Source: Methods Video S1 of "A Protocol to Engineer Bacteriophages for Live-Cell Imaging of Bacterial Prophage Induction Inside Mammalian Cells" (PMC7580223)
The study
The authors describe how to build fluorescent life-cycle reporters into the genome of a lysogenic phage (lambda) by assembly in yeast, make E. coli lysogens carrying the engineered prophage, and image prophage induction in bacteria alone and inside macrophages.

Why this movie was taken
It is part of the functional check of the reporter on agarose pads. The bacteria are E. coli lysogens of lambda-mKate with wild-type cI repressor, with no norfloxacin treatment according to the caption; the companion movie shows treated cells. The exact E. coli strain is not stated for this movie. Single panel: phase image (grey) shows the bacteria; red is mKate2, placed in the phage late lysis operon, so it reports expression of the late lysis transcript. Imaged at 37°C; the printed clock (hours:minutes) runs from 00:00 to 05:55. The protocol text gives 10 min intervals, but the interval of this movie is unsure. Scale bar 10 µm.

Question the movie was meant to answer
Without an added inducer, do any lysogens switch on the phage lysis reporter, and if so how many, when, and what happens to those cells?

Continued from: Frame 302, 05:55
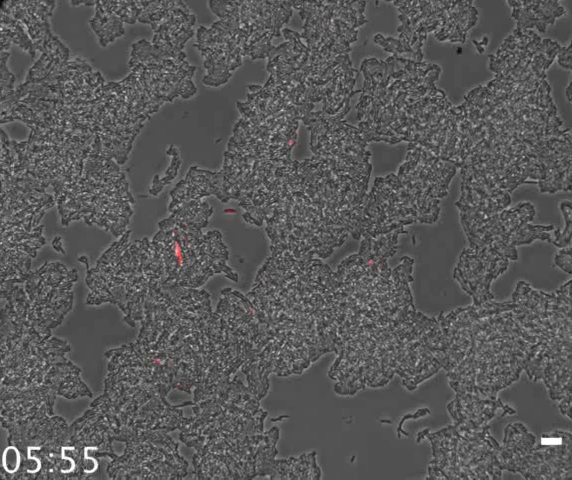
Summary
Each E. coli carries a lambda prophage silenced by CI, which is evidently inherited as cells divide. If DNA damage activates RecA, CI cleaves itself and transcription eventually reaches the late lysis operon, reported here by mKate2.

From 00:00 to about 02:35, lysogens grow from scattered rods into microcolonies, almost all without reporter. One cell near the left edge is already positive and brightens; a second joins it from 01:15. Between about 00:10 and 01:50, several mKate2-negative cells empty into pale ghosts, including a rounded cell that vanishes at 01:30.

A filament left of centre turns positive at about 01:50, brightens until about 03:00 and barely lengthens. The two left-edge cells lose their reporter abruptly, the first at 02:10–02:20 and the second at about 03:05, without a visible ghost. A central cell turns positive at about 02:50, and further, mostly weak cells appear from 03:20 to 05:55. Outward spread slows progressively from about 03:00 as colonies merge, probably through crowding or nutrient limitation. At 05:55 the filament still holds its reporter, about 245 minutes after first signal.

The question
Yes for switching, only partly for fate. Lysogens switch on the lysis reporter without inducer, but rarely: about a dozen cells over the movie, among thousands by the end. This is not a rate, because weak signals are near compression noise and lysis before mKate2 matures would be missed. Onsets are scattered: one before 00:00, others at about 01:15, 01:50, 02:10 and 02:50, and weaker ones to 05:40. In the norfloxacin companion movie, positives are more numerous and brighter among far fewer bacteria.

Fates differ. The filament, central, lower-central and lower-left cells stay intact to the end. Two early positives lose mKate2 suddenly while the cells there stay phase-dark, and a thin upper-right cell and a small-colony signal fade gradually. Lysis of a positive cell and phage release are not shown. DNA damage as the trigger is inferred; in other work spontaneous release of lambda falls sharply without RecA (PMC11253608).

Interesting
1. Most clear positives outlive the roughly 65-minute lysis time of thermally induced lambda (PMC3166277). In the norfloxacin movie many positives also persist for hours, but a few bright cells empty into ghosts about 55–80 minutes after first signal. The reporter phage can therefore lyse cells, and persistence is not peculiar to spontaneous induction. Too little holin, failed triggering or an effect of the insertion on lysis all remain possible. I am confident in the persistence, not the cause. Comparing with unmarked lambda, and adding chloroform to let accumulated endolysin reach the wall, would help.

2. Two left-edge positives lost mKate2 within minutes with no ghost, and a cell in the norfloxacin movie does the same. Leakage through a breached envelope, quenching in an acidified cell or a focus shift could explain it. I am confident in the loss, not the mechanism. A membrane-impermeant dye and a second, acid-resistant cytoplasmic protein would separate these.

3. Early ghosts lack mKate2. They may have lysed before visible reporter, but the cells that clearly lyse while positive in the norfloxacin movie glow for about an hour first, so death independent of phage is at least as likely; that movie has reporter-negative ghosts too. A non-lysogen and a holin/endolysin-deficient lysogen, imaged with propidium iodide, would test this.

4. The brightest positive is a filament that barely lengthens, and an isolated non-growing rod turns weakly positive between about 03:35 and 04:00 and then brightens, while other arrested rods stay dark. Damage could both arrest cells and induce prophage, or the lytic programme could itself block growth. My confidence is low with two cells. An SOS reporter, a recA mutant, non-cleavable CI and a reporter-free lysogen would discriminate.

